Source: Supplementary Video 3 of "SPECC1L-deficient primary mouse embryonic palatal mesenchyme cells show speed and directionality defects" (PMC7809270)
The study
The authors culture primary mesenchyme cells (MEPM) from the palatal shelves of E13.5 mouse embryos, wild-type or mutant for the cytoskeletal protein gene Specc1l, and use live imaging, automated motion analysis and manual tracking to study how they move.

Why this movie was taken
It belongs to the assay of spontaneous movement in flat 2D culture, with no wound. Left panel: medium density; right panel: high density (seeding densities given as 100 and 300 cells/mm² in the methods). Genotype is not stated for the movie; the related figure tracks show wild-type cells. Phase contrast, no fluorescent label. A few selected cells are tracked in each panel; green dots apparently mark their current positions. Trails are coloured progressively from red (beginning) to blue (end). Frames are 10 min apart; the printed clock runs from 00:00 to 08:40 (h:min). Scale bar 100 µm.

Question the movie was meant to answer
How do individual cells move over time, and how do their paths compare with those of nearby cells, at each density?

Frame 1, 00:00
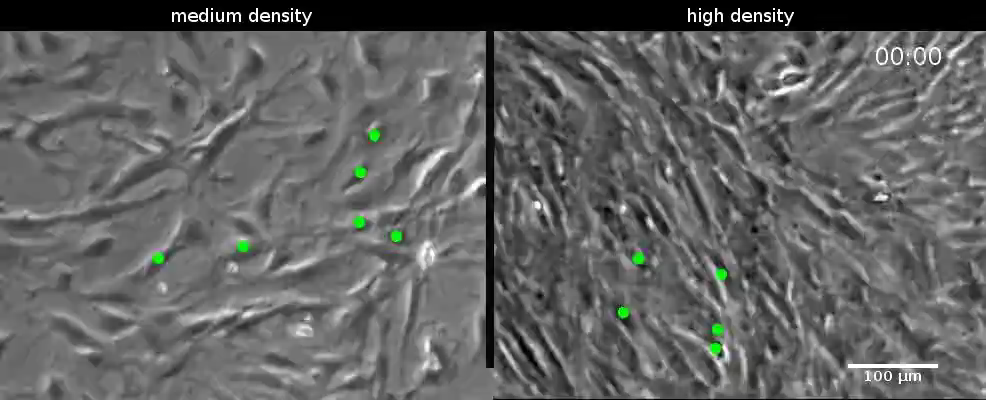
These are primary mesenchymal cells from the mouse secondary palate, most of them descended from cranial neural crest. In the embryo they fill the palatal shelves, and their movement probably helps the shelves remodel as they rise above the tongue and meet. Each cell crawls by pushing out an actin-rich protrusion, gripping the substrate through integrin adhesions and pulling its rear forward with actomyosin. Specc1l associates with actin and microtubules, so its loss could disturb this cycle. With no wound to supply free space or a direction, the assay asks what paths cells choose themselves, and whether crowding makes neighbours share them.

At medium density the cells have bare substrate between them and point in varied directions, although some already lie end to end in elongated strands. At high density they are slender and tightly packed side by side, forming a broad parallel array that meets a differently angled group, much like the nematic domains of other confluent fibroblast cultures. Steric crowding and contact guidance probably produced this order before filming began. Alignment gives each cell an axis but not a direction along it, so neighbours could still travel in opposite ways. The marked cells have no trails yet, so their motion remains unknown.

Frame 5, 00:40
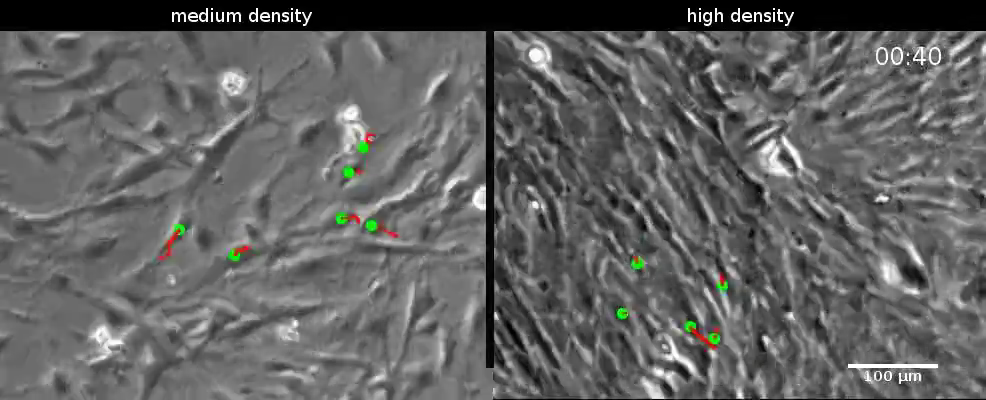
The cells are crawling, and their paths differ even between neighbours. At medium density, five marked cells shift toward the same side, including an adjacent pair whose paths run roughly parallel. The sixth goes the opposite way along a stretched strand, covering about 40 µm. In the packed array one cell slips about 35 µm along the shared axis, most of it in the first 10 minutes, while an immediate neighbour moves the other way. Three others move about 10 µm or less. This early contrast supports the idea that alignment supplies an axis but not a direction. The sudden slip may be release of a stretched rear, though nuclear repositioning could look similar.

Other cells round up and turn phase-bright at both densities, probably entering mitosis as adhesions loosen and cortical tension rises. At medium density, one beside a marked cell becomes two-lobed by 00:40, consistent with division; without a DNA label, blebbing or death remains possible.

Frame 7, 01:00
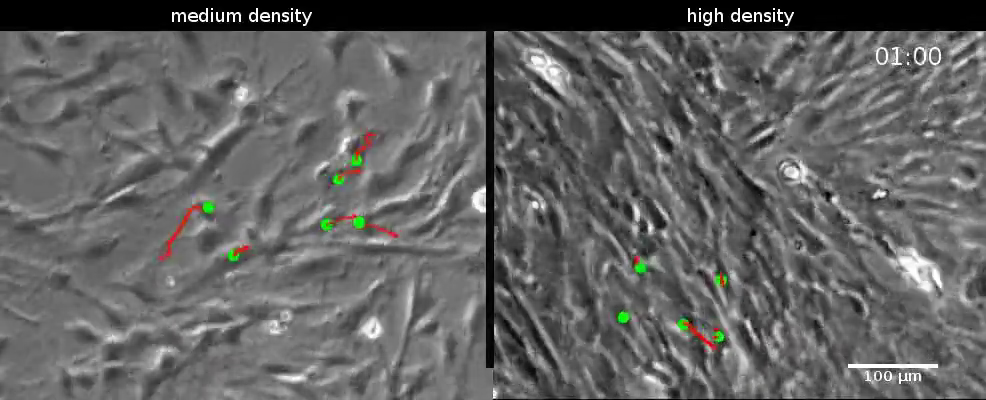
The medium-density cells still crawl freely, while the packed cells mostly jostle in place. The cell that ran along the stretched strand covers nearly 30 µm in 10 minutes, then about 18 µm after turning sharply off its line, so free substrate probably lets it repolarise. The adjacent pair keeps moving roughly in parallel. Two cells below them move the same way, the rear one nearing where the front one began, which suggests following along a shared strand or guidance cue. In the array, no marked cell shifts more than about 8 µm; the cell that slipped has slowed, so its burst did not become sustained migration.

Proliferation continues in the crowd. One rounded cell becomes two-lobed by 01:00, and another rounds up, then elongates; both lengthen roughly along the local cell axis. Neighbour geometry may orient the spindle, but two cases prove little. At medium density, the two-lobed cell loses much of its brightness, consistent with daughters respreading and favouring division over death.

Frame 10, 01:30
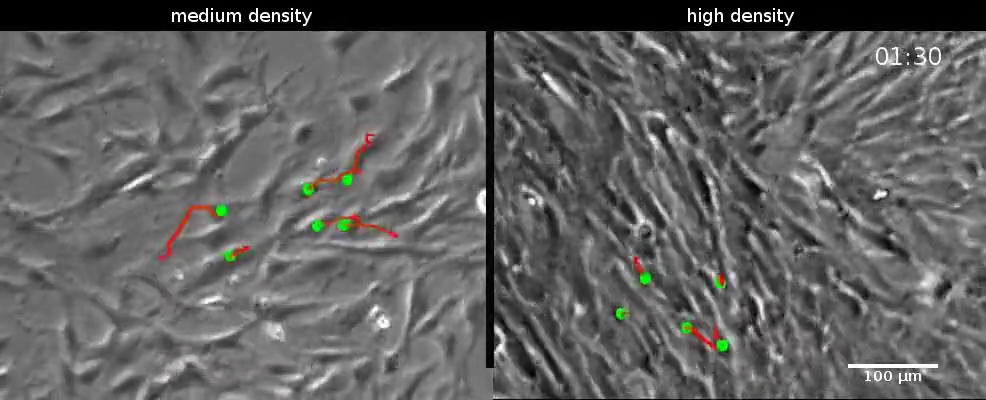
In the crowd, dividing cells re-enter the array quickly. The two-lobed cell loses its bright rim within 10 minutes, leaving slender bodies along the local axis. The elongating one resolves into strands lying roughly end to end, and a third rounded cell turns angular, then flattens by 01:30. Re-forming adhesions and neighbour contact probably restore shape and alignment; the flattening argues against death, though two daughters are not clear in every case.

At medium density, the upper pair now resembles leader and follower: the front cell advances about 35 µm, mostly after 01:10, and the rear one turns onto its path. The lower pair's rear cell also closes in along its leader's path. A shared matrix track or aligned neighbours could explain this without signalling between cells. In the array, three marked cells creep 6–12 µm the same way along the axis, including the earlier slipper, now reversing slightly; two barely move. Local coordination is possible, but these shifts are small.

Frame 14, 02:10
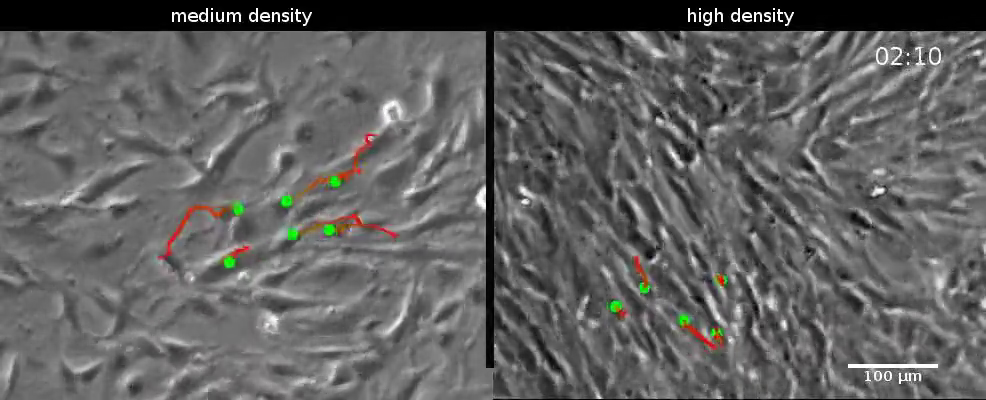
The medium-density cells keep persistent paths, while the packed cells shuttle along their axis. Both leader-follower pairs advance the same way, fronts by nearly 30 µm and rears by about 15 µm. The lower leader stalls until 01:50, letting its follower gain slightly, then surges about 20 µm after 02:00. Stalling and surging would fit cycles of adhesion and rear release. The lone cell moving oppositely comes within about 55 µm of the upper leader; their meeting could test contact inhibition of locomotion.

In the array, the shared drift suggested at 01:30 breaks down: one of those cells continues about 11 µm, while the earlier slipper turns back and another largely retraces its path. This favours back-and-forth motion between crowded neighbours over lasting coordination.

At medium density, two rounded cells become two-lobed by 01:50 and 02:00, then lose their bright rounded form within 10 minutes, consistent with division and respreading. A third rounds up behind the upper pair.

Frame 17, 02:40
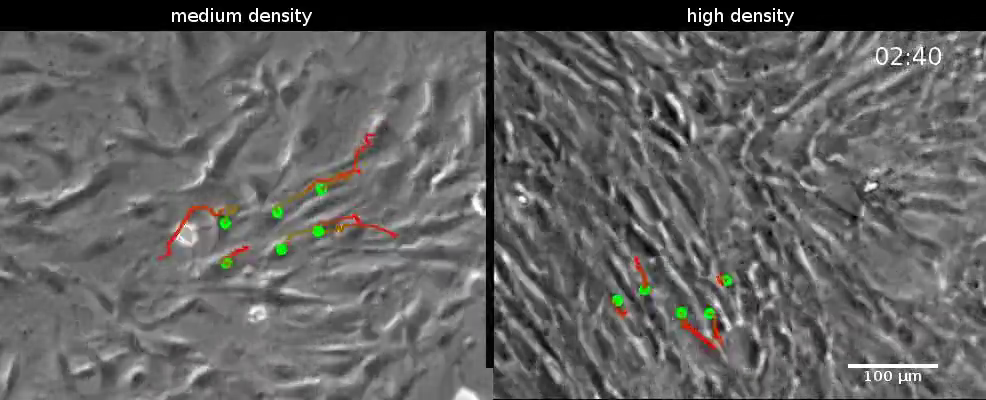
The lone medium-density cell reverses, while the upper leader facing it keeps going, so any contact response is one-sided. The lone cell backs off about 15 µm by 02:20, pauses, then turns toward a new heading; the leader stalls until 02:20, then advances about 16 µm. Contact inhibition, in which touching protrusions collapse and the cell repolarises, could explain this. However, their marked positions stay nearly 60 µm apart, no clear contact between them is visible, and unmarked cell material lies between, so spontaneous repolarisation remains possible. Both followers continue behind their leaders, consistent with shared guidance.

In the crowd, one cell that had only shuttled near its starting point, first one way along the axis and then back, now slides about 23 µm, fastest between 02:20 and 02:30. No other marked cell shifts more than about 10 µm, so packing permits single cells to slip while their neighbours stay put.

The rounded medium-density cell behind the upper pair respreads by 02:30 without clear daughters; another rounds up by 02:40 near the lone cell's starting point, probably entering mitosis.

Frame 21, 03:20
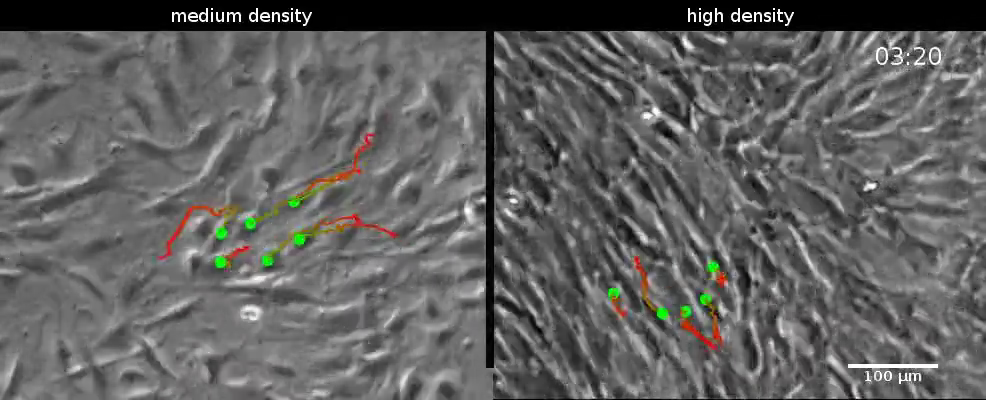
The medium-density leader brakes as it nears the lone cell, which weakens the one-sided reading at 02:40. It covers about 25 µm by 03:00, then only about 6 µm, as their gap shrinks from nearly 60 to about 35 µm. Contact or crowding may be inhibiting protrusion, but neither cell reverses and a pause in its crawling cycle is possible. Its follower continues until 03:10 before slowing, keeping the pair's spacing; the lower pair advances about 20 µm, so shared guidance still fits.

In the array, one marked cell slides about 33 µm along the axis over several frames, while three others shift 9–21 µm roughly the opposite way. Crowding therefore permits sustained sliding past neighbours, and alignment still does not impose direction.

The rounded cell beside the lone cell splits by 03:00 and begins flattening, supporting mitosis. In the crowd, another rounds up by 03:10 and at 03:20 shows two bright lobes lying across the local axis. It may be dividing, but a bright neighbouring strand touches it, so a single view cannot give the division axis or test whether neighbours orient the spindle.

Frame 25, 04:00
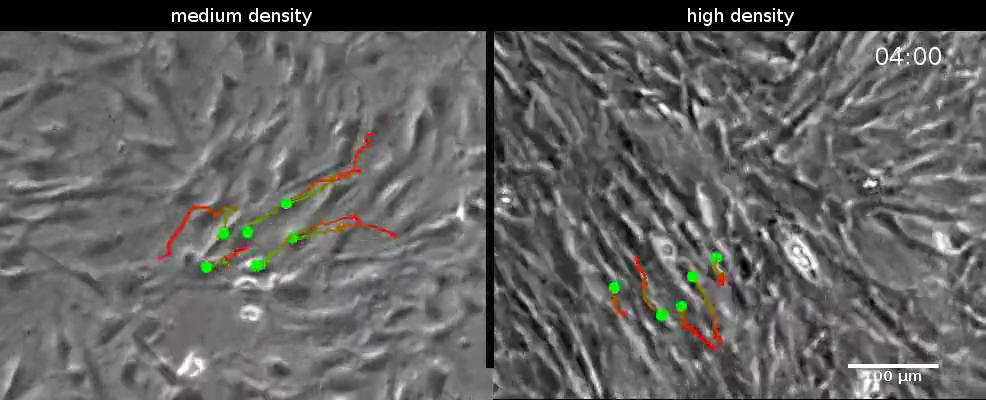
The medium-density upper pair stalls in front of the lone cell. The leader advances about 10 µm by 03:30, then makes no further headway, ending about 27 µm from a lone cell that also holds its place. Its follower sits still until 03:50, then creeps about 9 µm closer, so the pair begins to bunch. Crowding, contact inhibition and an ordinary pause between crawling cycles would all look like this while contact itself remains unresolved. The lower leader moves about 13 µm after 03:40, so the hold-up affects only the cells facing the lone cell.

In the array, the cell that slid 33 µm stalls, while the cell that began slipping at 02:20 moves about 28 µm the opposite way in two main steps. Three others move 7–11 µm roughly with it, suggesting local, perhaps temporary, agreement.

Several crowded cells round up, probably for mitosis. One slender cell swells within about 20 minutes into a bright ellipse, still elongated along the array, perhaps because neighbours confine it. Its inner lobes may be daughters, but division is unproven. The cell that was two-lobed at 03:20 gives way to two slender bright bodies nearly end to end along the axis, consistent with daughters respreading into alignment.

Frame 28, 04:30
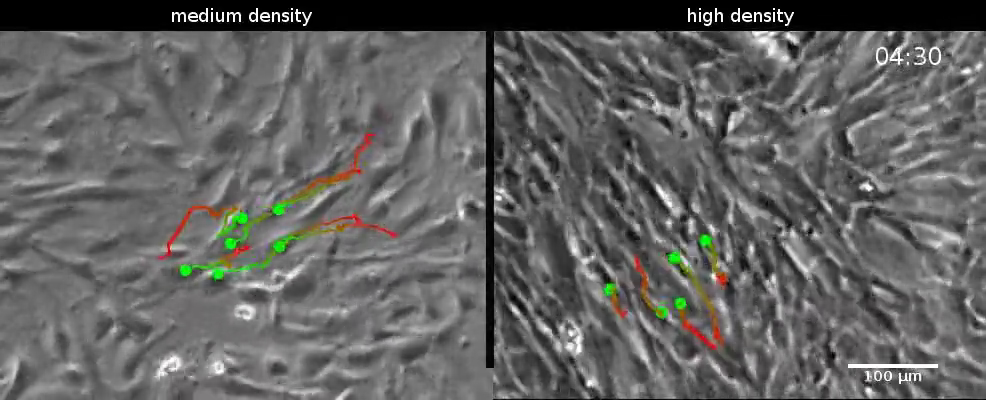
The upper leader at medium density moves on about 22 µm and passes beside the lone cell, which turns back along its original heading for about 26 µm. They come within about 19 µm at 04:10, then separate. Any contact inhibition was therefore temporary; with free substrate, both cells probably found room to sidestep. The lower leader creeps until 04:20, then jumps about 30 µm, like the stall-and-surge at 02:10 and consistent with sudden rear release. Both followers advance too, by 11–17 µm.

In the array, two neighbours slide 23–29 µm the same way, each fastest after 04:20, while three others move about 6 µm or less. Their shared timing suggests mechanical coupling or a local gap opening, still confined to a small group.

The bright crowded ellipse collapses by 04:10 into slender parallel strands, consistent with division and respreading. Another crowded cell rounds up by 04:10 and remains rounded, probably in mitosis.

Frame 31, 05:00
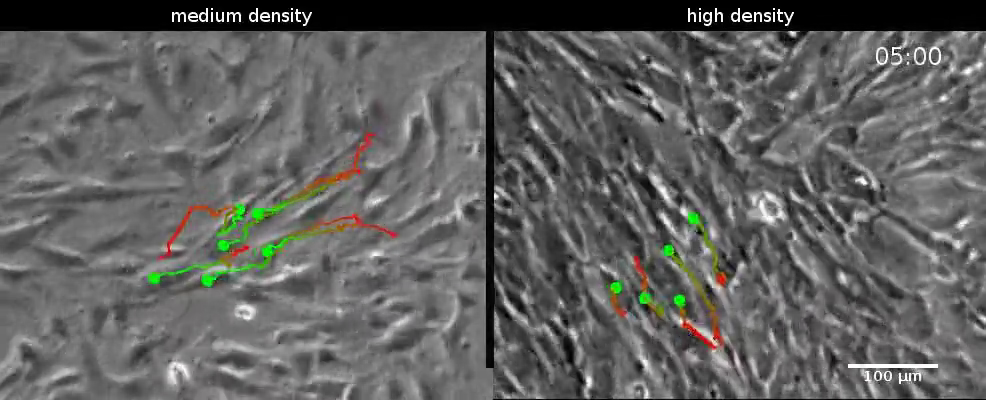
The high-density cells still shuttle along their shared axis. The cell that slid 33 µm before stalling now reverses about 24 µm, mostly between 04:40 and 04:50, nearly retracing its path. Another advances steadily by about 28 µm, and its neighbour follows about 11 µm in roughly the same direction. The other two shift 7 µm or less, so local agreement now includes a former opponent but still isn't array-wide. Traction exchanged between neighbours, or a gap opening, could bring this about.

At medium density, the upper follower advances about 25 µm but slows as it comes within roughly 20 µm of the lone cell, much as its leader did. That repetition favours crowding or contact inhibition over a chance pause, though contact remains unresolved. The leader slows too, so the pair bunches. Below them, the foremost cell covers about 36 µm, and two behind it move about 14 µm the same way.

The crowded cell rounded since 04:10 flattens by 04:40, consistent with completed division, while another rounds up by 05:00, probably entering mitosis.

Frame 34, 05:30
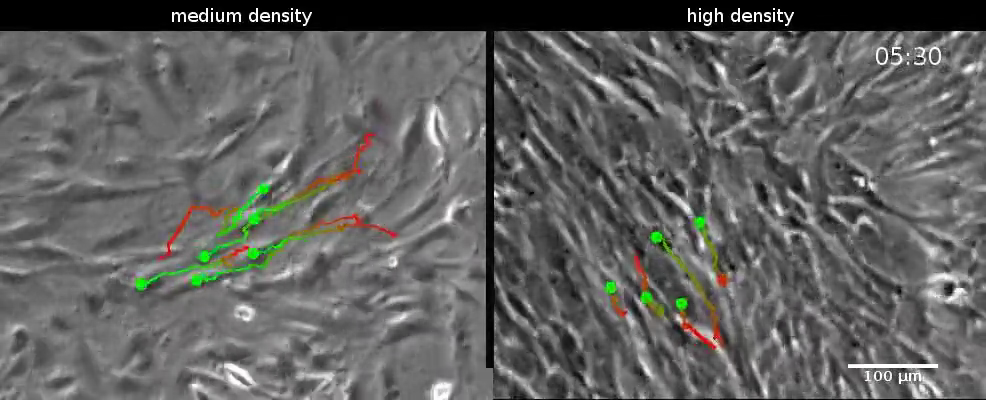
The medium-density lone cell and the upper follower pass in opposite directions, as the lone cell and leader did at 04:30. They come within about 16 µm by 05:10; then the lone cell accelerates past, covering about 35 µm, while the follower barely advances until after 05:10. Crowding may therefore delay these cells without redirecting them for long, which argues against a strong, lasting contact inhibition. The leader speeds up to about 24 µm, undoing the bunching, and the lower cells advance 11–16 µm the same way.

In the array, two neighbours exchange roles: the cell that advanced about 28 µm by 05:00 turns back about 8 µm, while the one that had followed it now moves ahead about 20 µm. That second cell has kept almost one heading since 02:10, gaining about 125 µm, so a packed cell can migrate persistently even though most of its neighbours shuttle. Three others shift about 6 µm or less, so the wider agreement at 05:00 was short-lived.

The crowded rounded cell becomes irregularly lobed by 05:10 and flattens by 05:20, consistent with division; another rounds up. At medium density, a cell brightens while still elongated, so neighbour confinement, suggested at 04:00, may not be needed for that shape.

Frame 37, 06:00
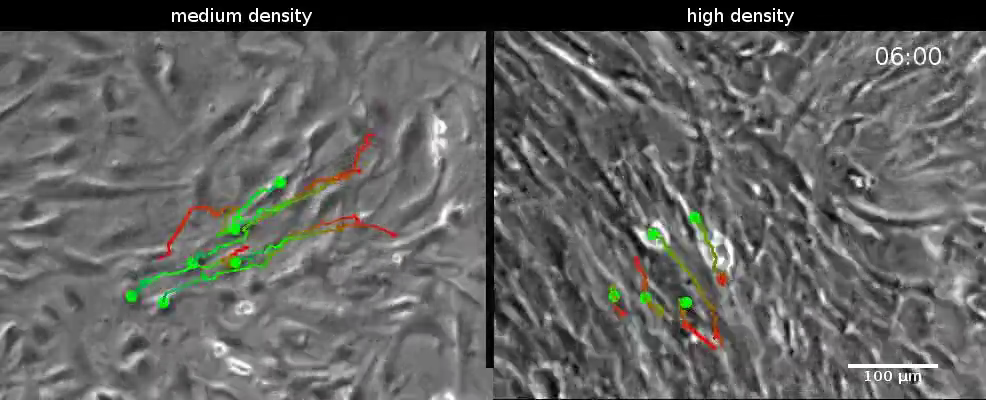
A marked cell in the packed array stops its long advance and rounds up by 05:50, probably entering mitosis as its adhesions loosen. This shows how the cell cycle can interrupt migration; the cell shifts only about 5 µm. Another bright, swollen cell appears beside its neighbour's trail by 06:00, but overlap hides whether it is the marked neighbour. The other marked cells move about 10 µm or less, so the crowd mostly jostles. The cell that rounded at 05:30 flattens by 05:40, rather briefly for a whole mitosis, so its division is uncertain.

At medium density, the lone cell and upper follower separate freely, moving about 19 and 24 µm in opposite directions, which supports a delay rather than lasting inhibition. In the lower group, one cell gains on the foremost until 05:50, when about 24 µm separates them. It then slows as the foremost cell, stalled until then, advances about 20 µm. A push is possible, but so is ordinary rear release.

Two bright elongated medium-density cells shorten, then form paired bodies by 05:50 and 06:00, consistent with division.

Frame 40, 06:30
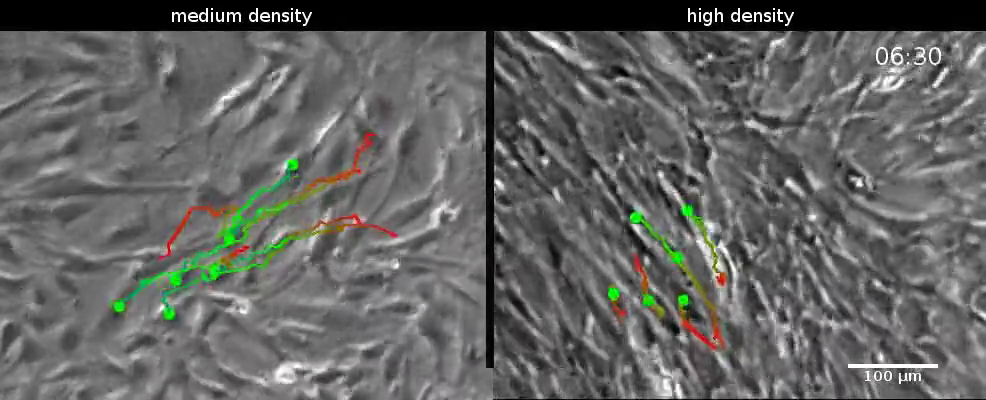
The marked crowded cell divides, confirming the mitosis suspected at 06:00. Two daughters are marked by 06:10 and separate along the array's axis from about 23 to 55 µm in 10 minutes, then to about 63 µm. One continues along its mother's heading while the other moves back over her path. Daughters probably re-adhere and migrate apart within the same confined lane, so division sends sisters in opposite directions without breaking alignment. The swollen cell nearby shows inner lobes, then lengthens into slender strands by 06:30, also suggesting division. It is probably not the marked neighbour, whose marker stays ahead of it and advances only about 11 µm. The other three marked cells barely move.

At medium density, the lone cell moves about 25 µm away while most of the opposing cells advance 14–27 µm. The lower leader instead turns off the shared heading for about 14 µm as the upper leader draws closer, so any shared guidance can be abandoned. Crowding or spontaneous repolarisation could explain that turn.

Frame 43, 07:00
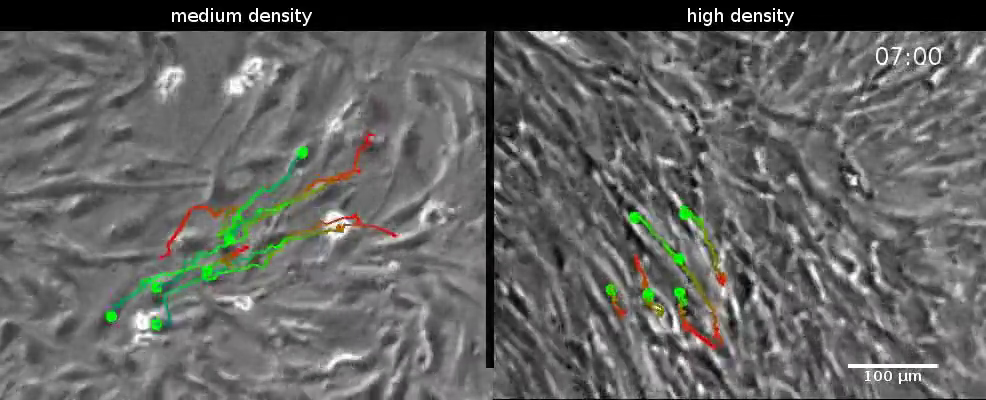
A burst of mitosis sweeps through the medium-density cells while the crowd barely migrates. One long cell contracts into a sphere by 06:40, stays round for at least 10 minutes, then splits by 07:00 along its former long axis. Retraction fibres left at its old attachment sites may have kept that orientation for the spindle, as proposed in other adherent cells (PMC7521479), so neighbours need not supply it. Ahead of the lone cell, another becomes two-lobed by 06:50 along its former axis and then dims, consistent with respreading. Three more round up, and the one beside the lower leader forms two bodies by 07:00.

The lone cell advances about 17 µm, stopping after 06:50 about 45 µm from the dividing cell ahead of it; obstruction is possible. The lower leader holds until 06:50, then moves about 15 µm up against the cell splitting next to it. That cell rounded about 20 µm from the leader's mark, where a separate flat cell had been, so the leader itself is probably not the one dividing. The upper leader advances about 25 µm, its follower hardly at all.

In the array, the sisters stay put, so their rapid separation was a brief post-division burst, probably respreading more than sustained migration. The others shift 10 µm or less.

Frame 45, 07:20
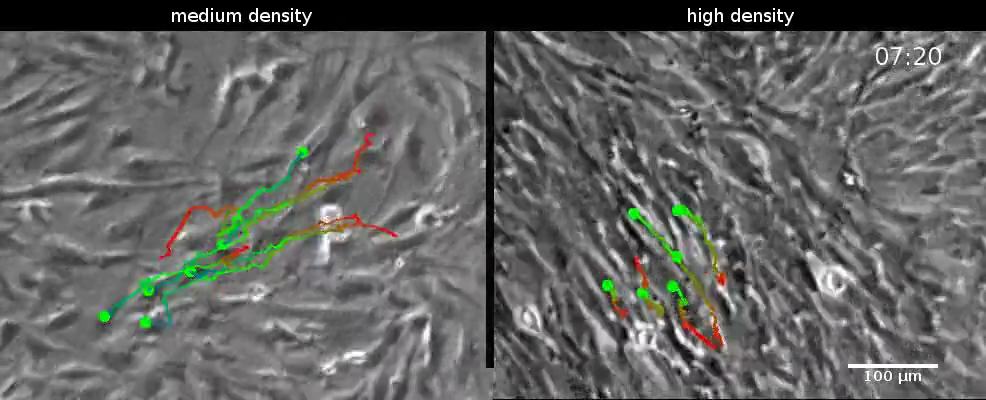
Mitosis now moves to the crowd, while many rounded medium-density cells respread. In the array, at least three cells swell and turn phase-bright between 07:10 and 07:20. One keeps a tapered tail along the shared axis, perhaps an incompletely retracted attachment that preserves its orientation. All marked crowded cells shift 10 µm or less, so packing still limits them mostly to jostling.

At medium density, a rounded cell becomes two-lobed by 07:10, and its bodies stand about 40 µm apart by 07:20, across the marked cells' migration paths. Division there was not aligned with the shared heading. The upper dividing cells flatten, probably as adhesions re-form. The two bodies beside the lower leader also dim by 07:10, consistent with daughters respreading, and the leader moves about 12 µm into their place, then stops.

The lone cell stays put although the dividing cell ahead has flattened, so rounding alone doesn't explain its stop. One opposing cell advances about 20 µm and the upper follower about 16 µm; the other two shift about 7–11 µm.

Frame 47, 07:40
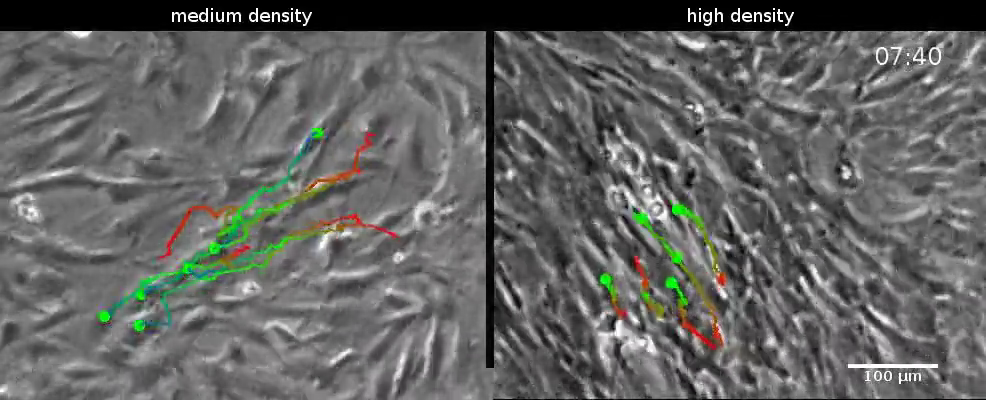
Division dominates the crowded cells. The swollen cell with the tapered tail holds two bodies in line with that tail by 07:30 and has flattened by 07:40, supporting the idea that leftover attachments orient division. Just ahead of the marked sisters, one cell brightens by 07:30 and several rounded bodies cluster there by 07:40, two about 25 µm apart and probably new daughters. The nearby sister slips back about 10 µm; rounding neighbours may push her, though ordinary shuttling is as likely. The other marked cells shift about 7 µm or less, two going out and back. One marker is lost after 07:30, leaving that cell's fate unknown.

At medium density, the lone cell resumes its heading, covering about 20 µm by 07:30 and 8 µm after, so its stop was only a pause. Of the opposing cells, the foremost and one other hold still; three creep about 8–10 µm. The pair split across their path respreads, while another cell rounds up by 07:30 and becomes lobed by 07:40, probably dividing.

